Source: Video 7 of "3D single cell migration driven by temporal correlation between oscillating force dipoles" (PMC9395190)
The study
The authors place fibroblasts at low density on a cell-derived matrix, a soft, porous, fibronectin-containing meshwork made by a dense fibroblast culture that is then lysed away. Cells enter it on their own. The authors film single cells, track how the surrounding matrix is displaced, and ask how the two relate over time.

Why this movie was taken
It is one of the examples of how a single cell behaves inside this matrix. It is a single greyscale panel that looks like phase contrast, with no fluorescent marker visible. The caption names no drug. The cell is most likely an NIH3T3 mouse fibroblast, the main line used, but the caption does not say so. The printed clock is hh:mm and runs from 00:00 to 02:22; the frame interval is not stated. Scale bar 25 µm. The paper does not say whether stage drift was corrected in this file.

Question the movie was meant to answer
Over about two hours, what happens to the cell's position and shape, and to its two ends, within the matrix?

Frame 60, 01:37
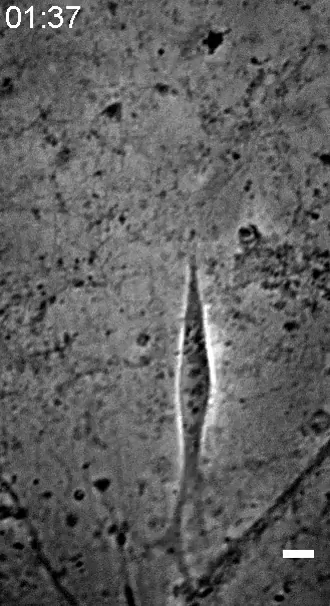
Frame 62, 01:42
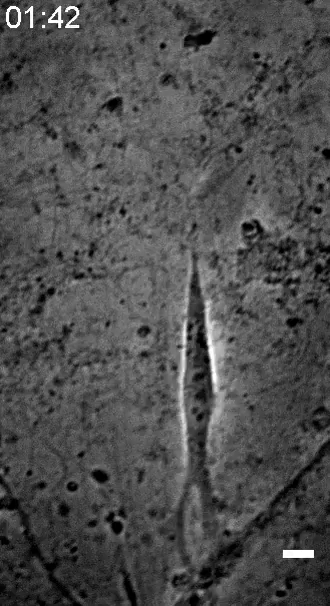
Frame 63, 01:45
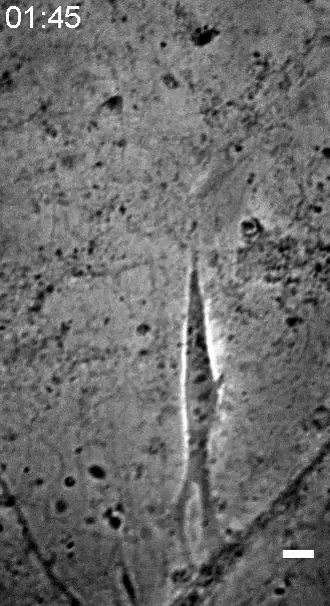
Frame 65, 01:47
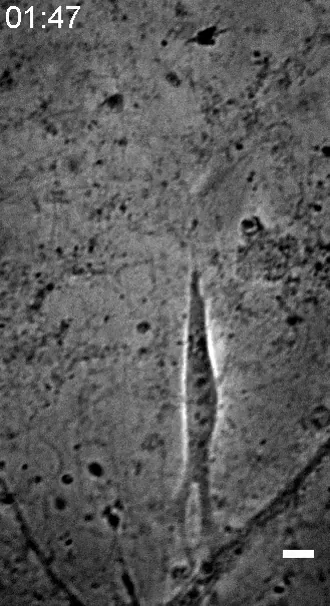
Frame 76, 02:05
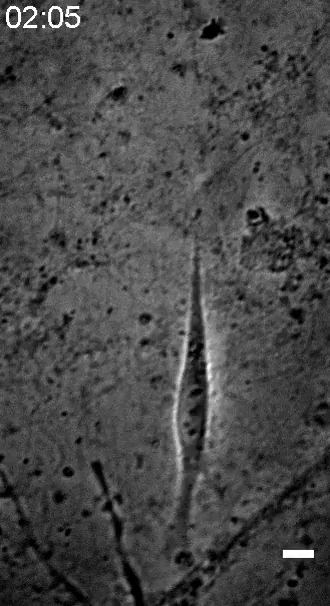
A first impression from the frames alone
The tail refills rearward for about 15 minutes while the body keeps moving forward, then releases. Seen: at 01:47 the dark part of the tail has drawn forward and only a faint thread reaches back. Through 01:52, 01:57 and 02:05 the dark tip lies progressively farther back relative to the dark knob fixed in the matrix, by roughly 10 to 15 µm on my reading of the close-ups. Over the same time the nucleolus-like patches advance. By 02:10 the tail has shortened sharply. The notes read this as lasting anchorage; the added point is that material appears to move against the direction of migration just before release. Inference: contraction around the middle, or the bulky probable nucleus resisting at the neck, may push cytoplasm both ways, or the tail may re-extend along its own retraction thread. A focus change could also darken an existing thin tail.

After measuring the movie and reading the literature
Cell tail briefly re-extends rearward before letting go
In one crawling fibroblast, the faded thin end of the tail darkens again about 12 micrometres back, over ground it held minutes earlier, and then shortens abruptly; the tail as a whole keeps thinning, so it is not refilled, and the cause is untested.

A spindle-shaped fibroblast crawls down the field, drawing out a thin tail. The first reader saw the tail refill rearward for about 15 minutes while the body advanced, then release. The decisive tests, a membrane or cytosol label and z-stacks, do not exist for this film, so material flow remains untested. This is one event in one cell.

The file holds 58 distinct images about 2.5 min apart, and the field drifts about 20 px across the window. I registered on matrix beside the tail.

The shape change survives. In frame 65 the dark tail ends bluntly and the thread behind it is no darker than background. By frame 72 the thread is dark about 12 µm farther back; between frames 77 and 78 the tail shortens by about 10 µm.

Its meaning narrows. The thread reached at least as far back in frames 60-62, so the tail re-occupies old ground. The zone nearer the body lightens while the thread darkens, and only later darkens. The stem narrows from 452 to 243 px² of dark area, so the rear empties overall. These count against cytoplasm pushed backward as a front. The body stalls to frame 70, then moves on; at stricter thresholds the rearward shift comes in frames 70-77, during that advance, which supports the reader.

A general focus change is unlikely, since matrix sharpness does not follow the thread. The tail alone tilting out of focus remains a serious rival, at about one in three.

Of four other movies, one shows tail-tip re-extension. In Video 8 the actin-labelled tail regrows about 17 µm in 8-11 min, and again later, but neither regrowth is promptly followed by release. Video 5's thread thickens while the body moves back toward it. Video 9 showed nothing at coarse sampling and Video 10 has no tail. An earlier thread in Video 7 darkened without its tip moving back. So release follows promptly in one of three re-extensions.

I favour brief re-extension along a persisting thread, at about 55%. Anchorage and mechanism are inference.

The source paper states protrusion and retraction cycles at both ends and cites Video 7 only for persistent motion. The figures I opened plot no tail length or calibre; Figs 4 and 5 were not opened. A moving state with an oscillating back protrusion is already described on 1D lanes (PMC11062138). What is left is one example in soft 3D matrix: a modest new case of a known behaviour.

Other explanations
1. The tail alone tilting out of and back into focus around frames 63-70 (about 33%). For: the thread was present before and after; proximal lightening with distal darkening fits a tilt; frame brightness jumps. Against: nearby matrix sharpness does not follow, but that test is blind to a z-shift of the tail alone, and it was not shown to detect a known focus change.

2. Bulk cytoplasm pushed backward by mid-cell squeezing or a nucleus stuck at a neck (about 7%). For: the stall in frames 65-70, and dark tail at 77. Against: the stem narrows steadily and the proximal zone lightens first. A dark bead at y 275, 268, 267, about 258 in frames 67-71 might be a pearl moving outward, but is not separable from matrix grains.

3. Drift, repeats or display (about 5%). Drift is real and as large as the effect, but the change survives local registration; repeats cannot create motion.

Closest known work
PMC11062138 (opened by passages): review of mesenchymal migration on 1D lanes; names a 'moving state with an oscillating back protrusion' and back-edge motion opposite to the front. Same: an elongated moving cell whose back edge goes rearward and then retracts. Differs: MDA-MB-231 on lanes, no re-darkening of a thread. What is left as new: one fibroblast example in a soft 3D matrix, along an existing thread.

PMC9395190 (source, opened by passages): protrusion/retraction cycles at both ends, stated generally.

Abstract openings only, not opened: PMC6863396, rear retraction in 3D by membrane tension and caveolae; PMC10881163, irregular abrupt retractions of a narrow fibroblast trailing edge, matching the release; PMC4197085, trailing-edge F-actin oscillations in leukocytes.

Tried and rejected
- Raw-frame positions: rejected, ~20 px field drift.
- Net refilling of the tail: tested by dark area in three zones and rejected.
- Re-extension only during a stall: rejected; at stricter thresholds it comes at frames 70-77, with the body moving.
- General focus change: three sharpness measures and halo, not supported; no positive control was run.
- Outward-moving bead: suggestive only.
- Earlier thread, frames 16-23: y 140-150 darkens (0.61-0.69 to 0.36) while y 160-170 lightens (0.13 to 0.52), tip not moving back.
- Rearward LifeAct bands as a herald of release in Video 8: bands near frames 30-90, 540-580, 625-650; 2 of 3 precede tip retraction, the first does not, and the largest retraction (frames 241-289) had no such band noted. Read by eye from the kymograph. LifeAct signal falls about 31% after frame 1 and matrix sharpness about halves; dimming would shorten the measured tail, not lengthen it. The centroid includes the tail, so its 'stall' is weak evidence.
- Frame 86 tip excluded: axis tracker failed.

